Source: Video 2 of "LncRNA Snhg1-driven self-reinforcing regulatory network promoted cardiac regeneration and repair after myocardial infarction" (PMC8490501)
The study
The authors raise or lower the level of Snhg1 in mouse cardiomyocytes, in culture and in the heart, and test what this does to the cell cycle, to cell number and to repair after myocardial infarction. They also test whether a c-Myc-binding sequence in the Snhg1 promoter matters.

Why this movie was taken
It is one of a set of time-lapse movies comparing three adenoviral treatments: Snhg1 with the normal promoter sequence (Adv-Snhg1-WT), Snhg1 with the c-Myc-binding sequence mutated, and a negative control. From the file order and text, this one should be Adv-Snhg1-WT; no label in the frames confirms it. The cells are cultured cardiomyocytes isolated from 7-day-old mice. Red is TMRE, a fluorescent dye that labels mitochondria; nuclei are not labelled separately. Single panel, black background. No clock or scale bar is visible in the frames supplied, and the frame interval is not given.

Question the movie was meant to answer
What do individual cardiomyocytes given this treatment do over time, and does the number of cells or nuclei change or stay the same?

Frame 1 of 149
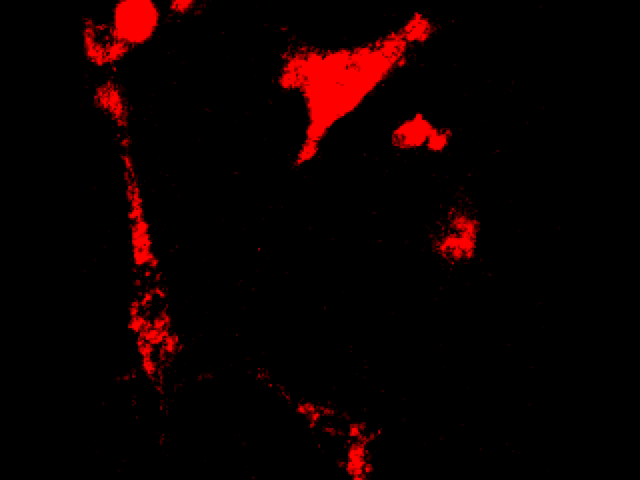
These are heart muscle cells from 7-day-old mice, an age at which most mouse cardiomyocytes are leaving the cell cycle. Many make a last round of DNA replication and split the nucleus without splitting the cell, becoming binucleate. The experiment asks whether extra Snhg1, here probably driven with its c-Myc-binding sequence intact, changes that outcome. True proliferation would require one cell to round up, divide its chromosomes and complete cytokinesis into two separate cells.

TMRE is drawn into mitochondria by their membrane potential, so it marks energized mitochondria, which cardiomyocytes pack densely to power contraction. It is also used to pick them out from mitochondria-poorer cells such as fibroblasts, although it does not prove identity.

The cells begin in mixed states. One large cell is spread on three arms and filled with TMRE, probably a mitochondria-rich cardiomyocyte; saturation hides any nucleus. A slender cell carries sparser, granular mitochondria along its length, and dimmer cells show only patches, so their true outlines may extend further. One compact, intensely labelled cell is round: it could be entering mitosis, loosely attached or stressed, and a single frame cannot decide. No cell is visibly dividing yet, and nuclei cannot be counted reliably.

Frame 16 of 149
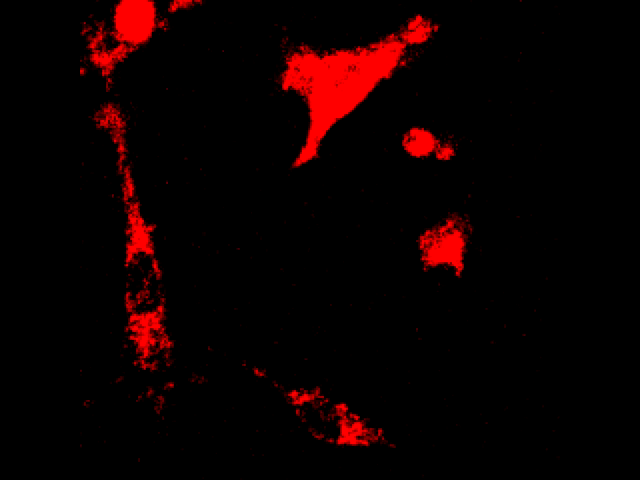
The cells are remodelling and crawling, but none divides. In the slender cell, mitochondria gather into two masses at either end of a cleared oval, probably the nucleus excluding them. The lower cell shifts and compacts, and a similar mitochondria-poor zone appears within it. Motors moving mitochondria along microtubules could produce this, as could the cell body changing shape or height; two mitochondrial masses do not mean two nuclei.

The small two-lobed body draws its larger lobe into a smooth sphere while the smaller lobe dims. Cortical actomyosin tension could round it this way, before mitosis or during detachment or injury. Both lobes were there at the start and are unequal, so they are not evidence of a division here. The patchy cell below it moves slightly, and both its TMRE-marked area and its total signal grow by about half. Mitochondria merely drawing together would not easily raise both, so more of the cell is probably settling into focus or its membrane potential is rising.

The large three-armed cell stays anchored, and the round cell remains round without furrowing, so its state is still unresolved.

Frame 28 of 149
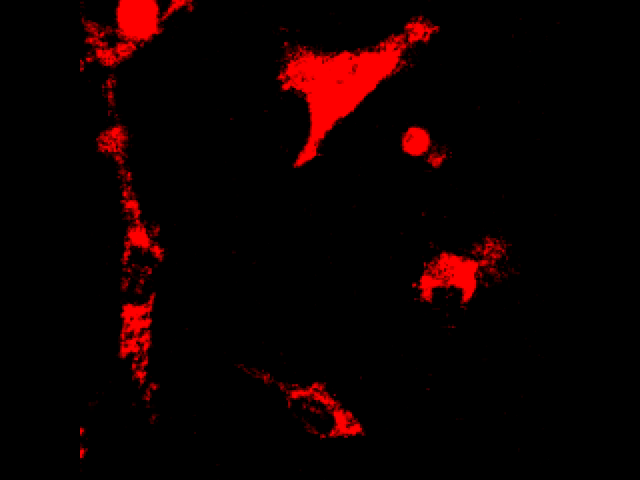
The patchy cell is now migrating and polarising, not dividing. As it crawls toward the lower cell, its mitochondria form a crescent behind a deepening clear notch, probably the nucleus displacing them. Midway through, a fainter mitochondrial patch appears on one flank between two successive images, adding nearly a third to the TMRE-marked area, and then persists. Mitochondria entering a protrusion whose membrane TMRE cannot show would fit, but so abrupt an arrival could also be a second, dimmer cell settling into focus alongside; without a furrow, it is no daughter cell.

The lower cell's mitochondria outline one oval void, fitting a single nucleus, while its far end draws in and a thin process reaches toward the slender cell. That suggests actomyosin contraction against an adhesion. In the slender cell, a mitochondrial cluster slides along the thinning process toward the cell body, and the lower mass narrows, by transport or by contraction of the cell itself.

The small sphere shrinks further without elongating or furrowing, which favours detachment or injury over mitosis, although its retained TMRE argues against complete loss of mitochondrial potential. The three-armed and round cells barely change, and no division has added a cell.

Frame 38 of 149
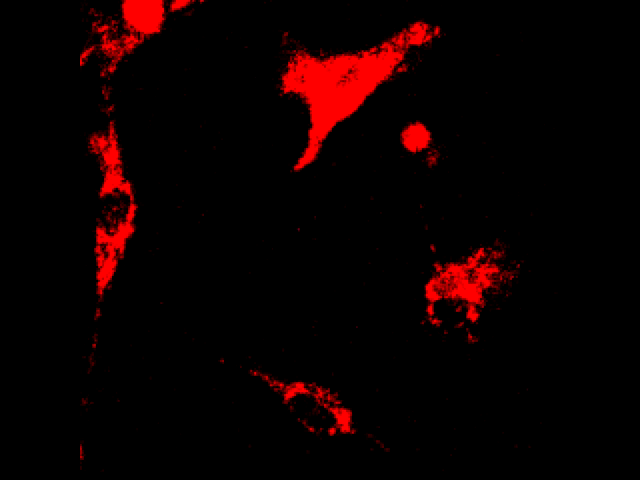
The slender cell is hauling itself toward the intensely labelled round cell. Its lower end first lets go and springs inward, then the body and nuclear zone advance, leaving a fine beaded trail of mitochondria behind. The rear adhesions probably failed while actomyosin pulled against a firmer front attachment. As it moves, its two mitochondrial masses join along the flanks of one shorter, rounder void. That fits mitochondria wrapping a single nucleus as stretch is relieved and weakens any reading of the two masses as daughter cells, although TMRE cannot exclude two overlapping nuclei.

In the patchy cell, mitochondria now nearly encircle the former notch, supporting a nucleus there, and fill the flank extension as strands continuous with the body. The lower cell keeps its single void and sends mitochondria into a second thin process at its opposite end, becoming more bipolar.

The small sphere has stopped shrinking and keeps its TMRE, so injury looks less progressive than it did. The three-armed and round cells hold their shape; no cell divides.

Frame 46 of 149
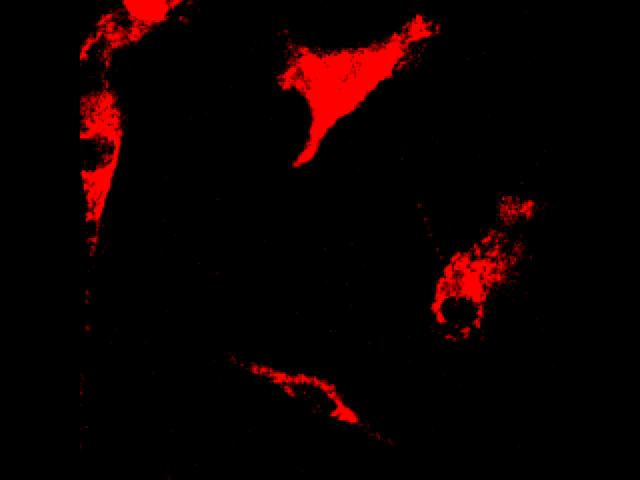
The slender cell keeps hauling itself toward the round cell, its front swelling with mitochondria while its rear tapers into a fading beaded trail. Body and nuclear void advance together, as expected of adhesion at the front and contraction behind. The void stays single, though the cell now runs partly out of view. The round cell itself is sliding out of view beyond it, so what it does next may be missed.

The patchy cell stretches away from its nucleus, now ringed by mitochondria as one round void, and a line of faint mitochondrial beads marks a thin process running toward the small sphere. The lower cell thins into a spindle; its mitochondria gather along one flank and into both processes, fading from the other, probably as the cell narrows or turns around its nucleus.

The small sphere vanishes abruptly at the end, without elongating or furrowing. At the same moment a granular TMRE patch appears beyond the patchy cell's extension: perhaps the sphere dislodged and resettled, or mitochondria in that cell's front. Either way, sudden loss favours weak attachment over mitosis, and the patch is not evidence of a daughter cell. The three-armed cell stays anchored, and no division is visible.

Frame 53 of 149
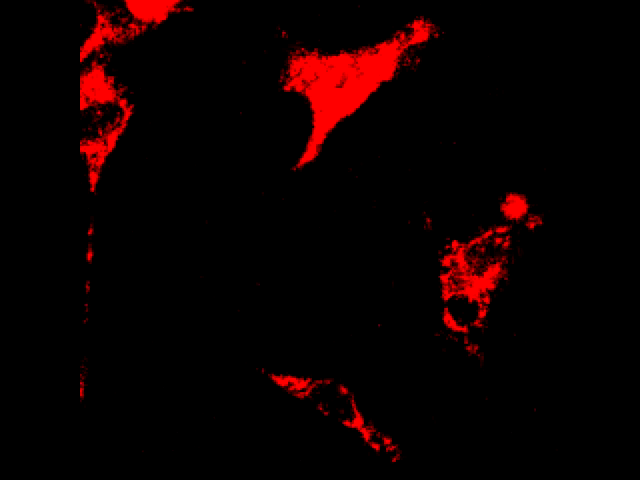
The displaced small body has rounded up again. The granular patch beyond the patchy cell condenses into a bright sphere with a small dim companion, then drifts back toward that cell's front. This two-part form resembles the original body, so a dislodged, resettled body now fits better than the last note's alternative of mitochondria in the patchy cell's front. Its TMRE shows it keeps membrane potential, and its rounding is not cytokinesis.

The patchy cell's front broadens and its mitochondria spread around a second, granular, dim zone beyond the clear nuclear void. This could be thin cytoplasm or a second nucleus; TMRE alone cannot say.

The slender cell continues toward the round cell, its nuclear region bulging sideways as the rear mitochondrial mass shrinks into a beaded tether, probably as tension shifts around the nucleus. The lower cell withdraws one process while mitochondria fill the opposite one, suggesting it is choosing a direction of travel. The three-armed cell stays anchored, and no cell divides.

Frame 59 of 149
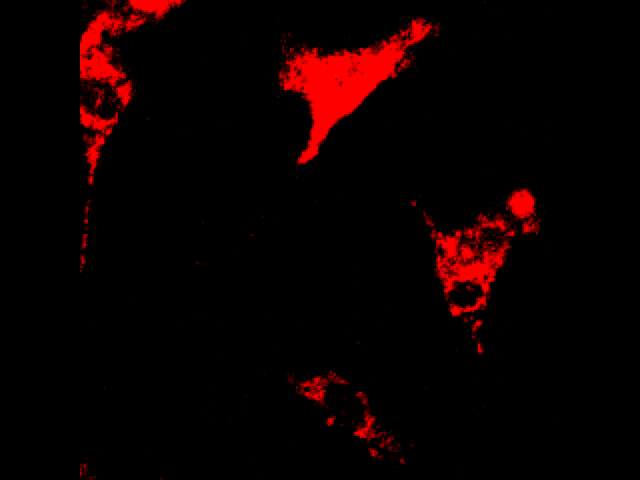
The patchy cell is behaving as a polarised migrating cell: its front fans out, mitochondria thicken the thin beaded process that already ran from one corner, and its rear draws into a tail. The nuclear void advances behind this front, as if protrusion and rear contraction pull nucleus and mitochondria forward together. The second dim zone shrinks and shifts as mitochondria fill around it, whereas the nuclear void stays round. Thin cytoplasm is therefore the likelier reading than a second nucleus, though TMRE cannot settle it.

The slender cell also moves its nuclear region forward, with mitochondria re-closing around the void and the rear still tapering into a fine trail.

The lower cell draws in one end and its TMRE becomes sparser and more fragmented around a wide void. Its neighbours do not dim, so mitochondrial dispersal, flattening out of focus or a local fall in membrane potential are all possible.

The small sphere keeps its shape and TMRE beside the patchy cell's front; the three-armed cell stays anchored. No cell divides.

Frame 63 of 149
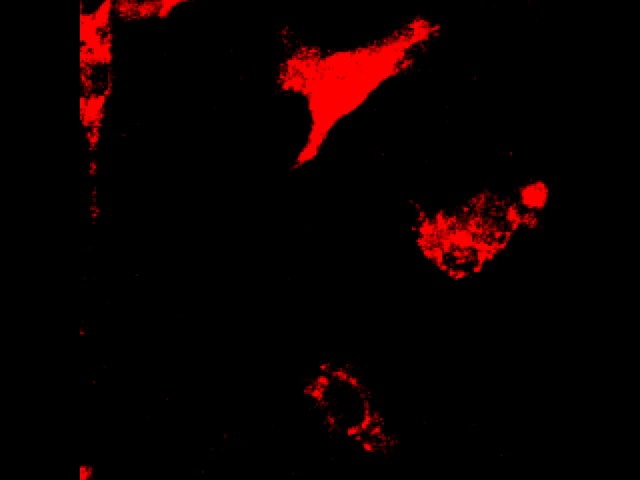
The patchy cell completes a step of migration by releasing its rear. Its beaded tail snaps in early, then the back end more gradually draws up and rounds, turning a long wedge into a short, broad cell. Rear adhesions probably failed under actomyosin tension while the front held. As the cell shortens, mitochondria cross and break up its clear nuclear void, perhaps sliding over or under the nucleus as the cell thickens. The dim zone near the front persists, so the last note's preference for thin cytoplasm over a second nucleus was too strong; the question is open again.

The round cell slips out of view without having furrowed, so its state is never resolved. The slender cell also moves farther out of view, its rear trail shortening into separate beads and its mitochondrial link to the patch beneath the round cell parting, through retraction or redistribution.

The lower cell compacts around one oval void, its mitochondria still holding TMRE, which argues against progressive loss of potential. The small sphere stays beside the patchy cell and the three-armed cell remains anchored. No furrow or new daughter cell appears.

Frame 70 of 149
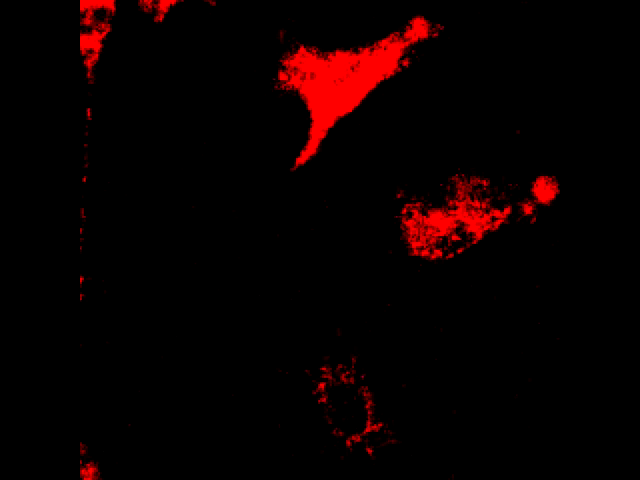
The patchy cell's body is pulling away from its former front. Its rear keeps drawing up and its flank facing open substrate spreads, while the mitochondrial strand toward the small sphere thins and nearly parts. Traction has probably shifted to new adhesions on that flank. Mitochondria fill the second dim zone as this happens, which again favours thin cytoplasm over a second nucleus. The original void persists only as a small, irregular gap, so nuclear number stays unproven. The sphere, a separate body since it resettled, is not being pinched off in division.

The slender cell advances faster, carrying its nuclear void almost out of view and paying out a long line of mitochondrial beads, probably in a thinning tail or retraction fibre.

The lower cell keeps one oval void, but its TMRE becomes finer and sparser, so the last note's case against falling potential is weaker; flattening or fluctuation could also explain it. A mitochondrial patch enlarges at the lower edge of view, probably a cell moving in. The three-armed cell stays anchored, and no cell divides.

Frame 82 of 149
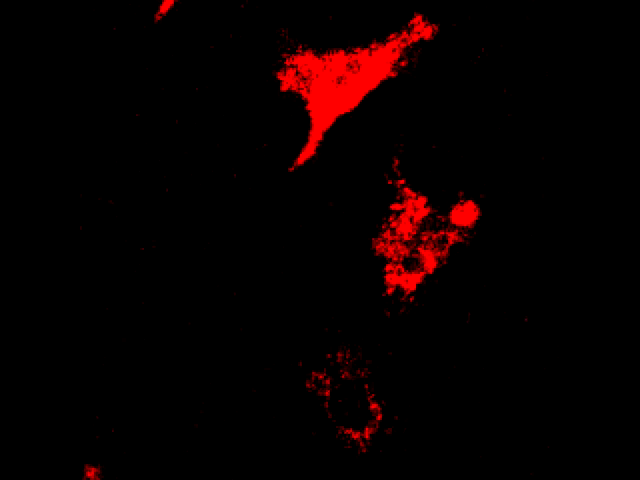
The patchy cell is turning its direction of travel. Its mitochondria leave the flank and former front, then gather along a new axis, with a beaded process reaching toward the three-armed cell and a lobe growing toward the lower cell. Adhesions at the old front probably failed while new ones took traction. Midway through, the small sphere is quickly drawn in against the body, so it is probably tethered to this cell and not lying free. This is approach, not separation of a daughter. The patchy cell's clear zones merge, shift and shrink within a few frames, so they cannot count its nuclei.

The slender cell pulls in its beaded trail and leaves view, which removes a cell from the field but is not evidence of death. The lower cell keeps one oval void and its sparse TMRE falls no further, weakening the case for progressive depolarisation. The patch at the lower edge has not advanced, so no cell has clearly moved in. The three-armed cell stays anchored; small gaps in its TMRE are too small to be whole nuclei. No division is visible.

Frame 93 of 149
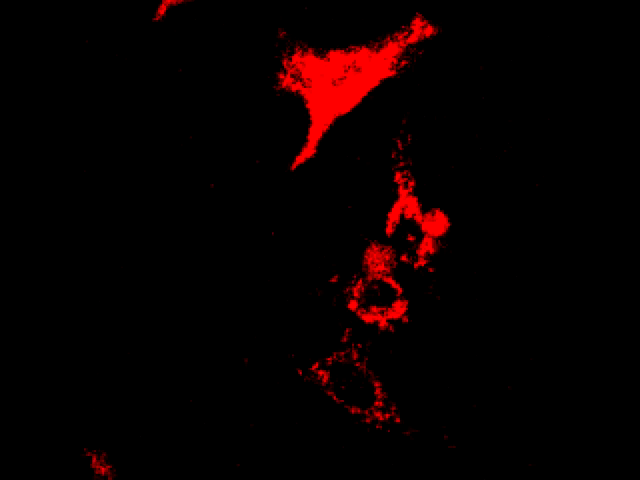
The patchy cell is resolving into two parts, the first change here that could add a cell. Two clear zones appear early, one behind the other, and persist. Mitochondria then clear from between them, leaving one TMRE-rich mass around each. The lower ring is nearly complete, while the upper is open on one side. The masses pull apart along the cell's travel axis, one reaching toward the three-armed cell and the other toward the lower cell, probably by opposing traction.

This could be late cytokinesis, a binucleate cell being pulled in two, or two overlapping cells separating. A second dim zone was already present before the rear snapped in, and some clear gap stayed visible through most of the turn. Two nuclei may therefore predate the split, which weakens the case for a mitosis in between; no rounding with a clear furrow was seen either, although TMRE would miss a thin bridge.

A diffuse round TMRE body stays with the lower mass, perhaps cytoplasm bulging out of focus; the small sphere stays with the upper. The lower cell turns more angular around its single void and keeps its TMRE. The three-armed cell stays anchored.

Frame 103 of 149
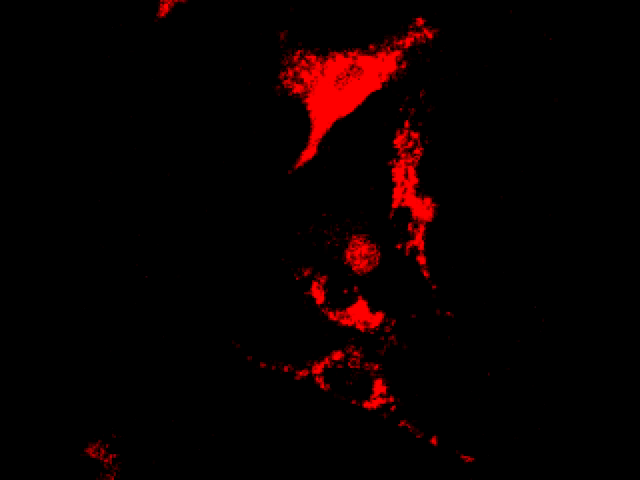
The two parts of the former patchy cell now behave as separately moving units. The upper one advances and elongates toward the three-armed cell, its mitochondria streaming forward while its rear narrows to a beaded tail, and the small sphere presses in against its side. The lower one shifts away sideways, and no mitochondria bridge the widening gap. Independent traction favours two cells, but it doesn't show whether they arose by cytokinesis, and TMRE could miss a thin membrane link.

The lower part's mitochondrial ring opens early and gathers into a crescent, probably as its cytoplasm spreads; the upper void is also small and open, so two nuclei remain unproven. The diffuse round body separates from the crescent and becomes a smoother sphere, so a large bleb or an overlying rounded cell is as plausible as cytoplasmic bulging.

The lower neighbour extends beaded processes at both ends around its single void and keeps its TMRE. In the anchored three-armed cell, a dim oval emerges, possibly its nucleus; my dismissal of its gaps as too small was premature.

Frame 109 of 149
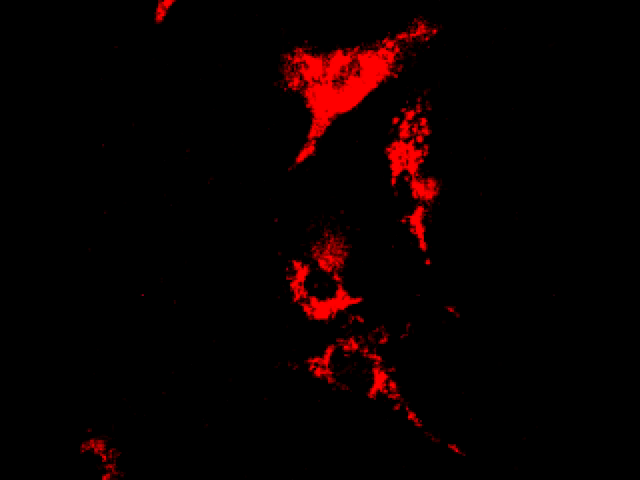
The lower of the two separated cells is re-forming its perinuclear mitochondrial collar as it moves away from the upper one. A thin strand first rises along the open flank of its crescent, then the arms close around one round void by the end. Mitochondria gathering around a nucleus, probably as the cell compacts, would do this, so a nucleus here is now better supported.

The diffuse round body gains a faint cap, loses its smooth outline and settles back against this ring. That favours an attached bleb or thick cytoplasmic lobe over the separate rounded cell I had considered equally plausible.

The upper cell draws in its beaded tail and spreads granular mitochondria forward, as expected of migration by rear release. Its small open void still cannot confirm a nucleus. The gap persists, supporting two cells but not how they arose.

The lower neighbour withdraws one process and keeps the other. The anchored three-armed cell loses TMRE while the others hold theirs: about a quarter of its saturated area has gone since just before this interval, in its shoulder and far arm as well as around the dim oval. A partial fall in membrane potential, thinning of the cell or a slight loss of focus could do this. It also exposes the oval, making a nucleus there more likely.

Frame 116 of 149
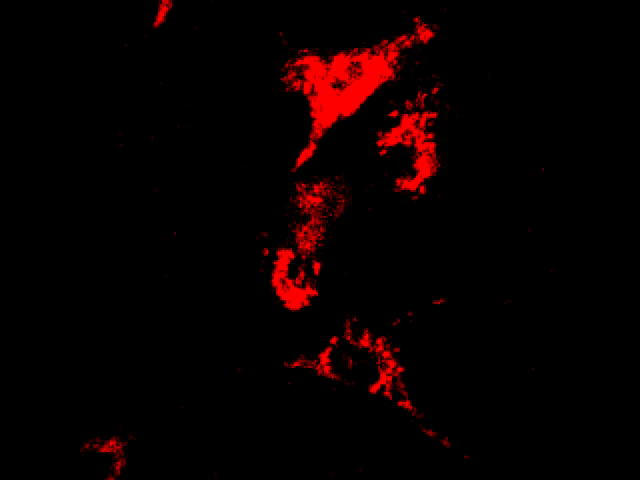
The upper of the two separated cells releases its rear: its mitochondria-filled tail draws in quickly, and by mid-interval its mitochondria curve around one wide, open void that then persists. Actomyosin contraction after rear adhesions fail probably compacts the cell around its nucleus, so a nucleus here is now better supported. As the tail draws in, the small sphere at its side stops being visible as a separate body: it has flattened, become hidden over the cell's mitochondria or been taken up, and TMRE cannot say which. Each separated cell plausibly holds one nucleus, though neither void proves it, and their origin remains unsettled.

The lower cell moves farther away. Granular mitochondria cross its void, then its ring opens on one side, perhaps as mitochondria slide over the nucleus. Its diffuse body shrinks as a second diffuse patch appears beyond it, toward the three-armed cell. This could be a thick lobe extending out of focus or an overlying, blebbing cell; my preference for an attached lobe was too firm, and two lobes are not a division.

The lower neighbour's short process refills with mitochondria, around the same void. In the anchored three-armed cell, the dim oval resolves into two small gaps, one toward each of its ends. They could be two nuclei or one nucleus crossed by a strand of mitochondria.

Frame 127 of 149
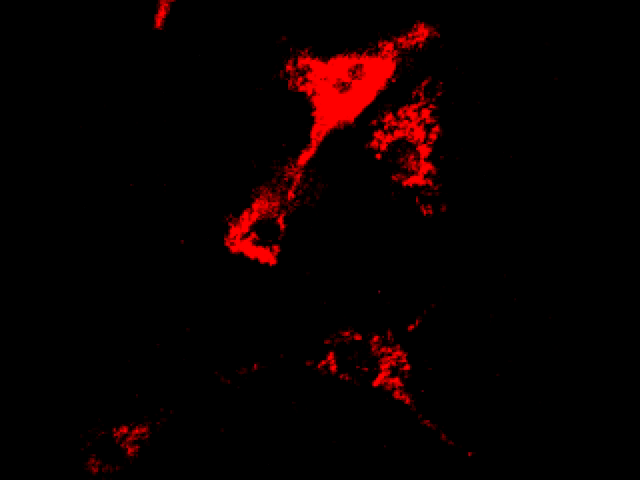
The lower of the two separated cells is migrating and respreading, with its perinuclear mitochondria travelling along. It swings past the tip of the anchored three-armed cell's arm. A mitochondrial spot briefly crosses its void, then one clear round void persists, strengthening the case for a single nucleus. Late and quickly, its ring becomes angular while the diffuse lobes collapse into a haze grading into its flank. Thick cytoplasm flattening onto new adhesions would fit, tilting back toward an attached lobe, although an overlying cell remains possible. At the same moment, granular mitochondria extend the three-armed cell's arm to this haze: contact or overlap, not proof of fusion.

The upper cell disperses its mitochondria into a looser network, and faint signal partly fills its void, probably from mitochondria above or below the nucleus.

The lower neighbour's short process loses its dense mitochondria, but scattered beads then lie well beyond its old tip. The process has probably lengthened and thinned, or beads belong to a process too thin to see whole; most mitochondria gather on the opposite side of the cell. At the lower edge, a cell now moves in, its mitochondria flanking a void; this raises the count by migration. No division is visible.

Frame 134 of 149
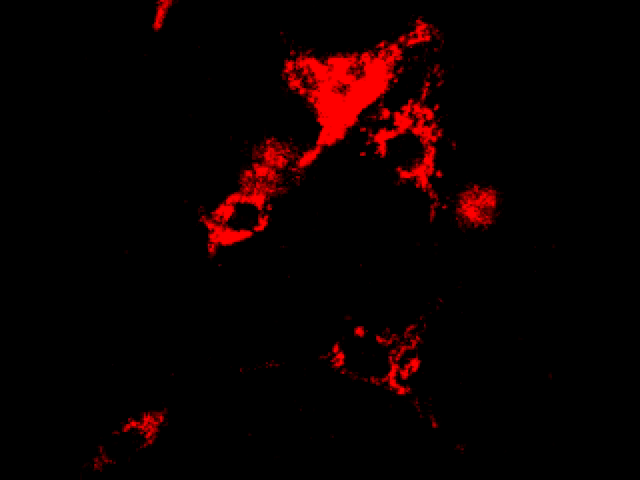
The lower of the two separated cells keeps migrating while its mitochondria close from an angular, open ring into a nearly complete collar, strengthening the case for one nucleus. Its haze re-forms as two diffuse lobes, so my suggestion that this cytoplasm had flattened onto new adhesions looks wrong; a persistent thick lobe or an overlying blebbing cell fits better. The anchored three-armed cell draws back the fine mitochondrial tip that crossed the haze, but its blunt arm still abuts the nearer lobe to the end. Contact or overlap is therefore lasting, though it still does not show fusion.

The upper cell's void clears late as its faint signal disappears, probably because mitochondria move off the nucleus or out of focus. A diffuse round TMRE body then appears abruptly beside its tail, one frame after a similar lump sat on the three-armed cell's far arm. A loosely attached or floating cell drifting past is likelier than a newborn daughter.

The lower neighbour's mitochondria thin into strands around one wide void. They leave its thick trailing process and string out along the newer, thin one on the other side, as a cell testing a new direction might do. The incoming cell shifts its mitochondria forward. No division is visible.

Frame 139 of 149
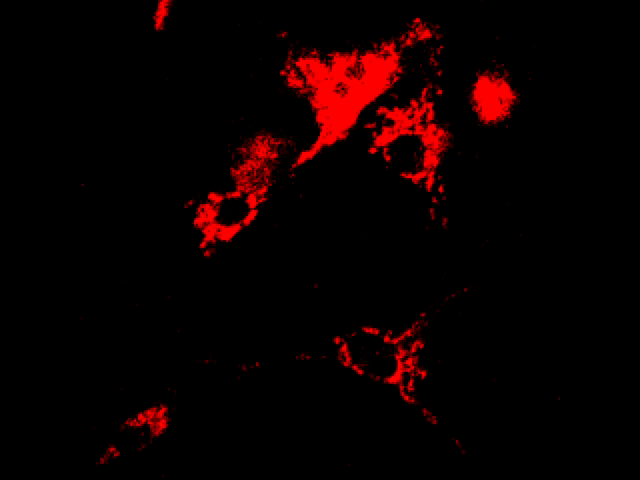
The round TMRE body beside the upper cell is moving independently, as a loosely attached or floating cell would. It jumps from that cell's tail to its outer flank in one step, then drifts farther while the upper cell stays put. It also becomes brighter and denser, probably by settling nearer focus, though a rise in membrane potential is possible. It shows no furrow, and its arrival is not a birth.

The upper cell thickens its mitochondria along one flank and thins its tail into beads around the same void. The lower separated cell keeps one collar and moves away with its diffuse mass keeping pace, so the two are probably attached. As it goes, a gap opens between this mass and the three-armed cell's arm: the two had been touching or overlapping, and they part cleanly, which argues against fusion.

The lower neighbour extends mitochondrial beads along three processes and outlines one wide void, so the loss from its thick process was temporary. In the anchored three-armed cell, the two gaps merge into one oval and then split again without changing place. Mitochondria shuttling across one nucleus, or between two neighbouring nuclei, would do this, so the count is still open.

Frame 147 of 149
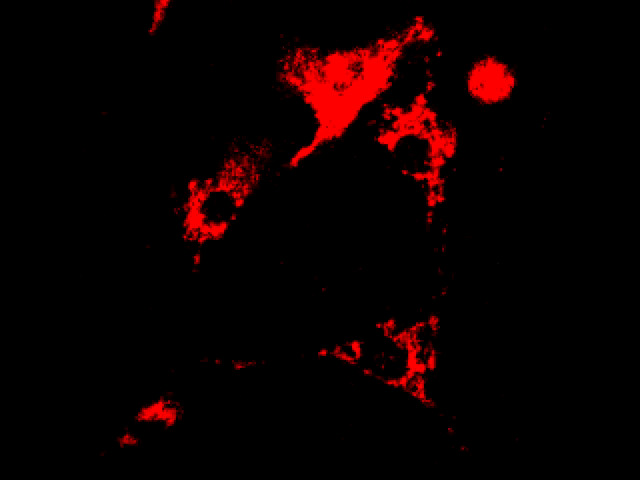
The two separated cells end the interval farther apart, each keeping mitochondria around one round void, so one nucleus apiece remains the best reading. The lower cell crawls away with its diffuse mass following and fading until its lobes blend into one haze against the collar. That favours an attached lobe flattening or leaving focus, though loss of membrane potential there is possible. The upper cell stays in place and moves mitochondria into its tail, ending in a line of beads toward the lower neighbour, probably along a thin process. Either cell could own the farthest beads.

The lower neighbour shifts mitochondria into its corners, breaking up its void's outline. The incoming cell draws its rear patch closer to its front. The round body becomes smoother without furrowing, as a loosely attached rounded cell would.

No new division appears. The patchy cell's split remains the only candidate gain by division; without a visible furrow or nuclear label, cytokinesis is unproven. Departures and arrivals also change the count.

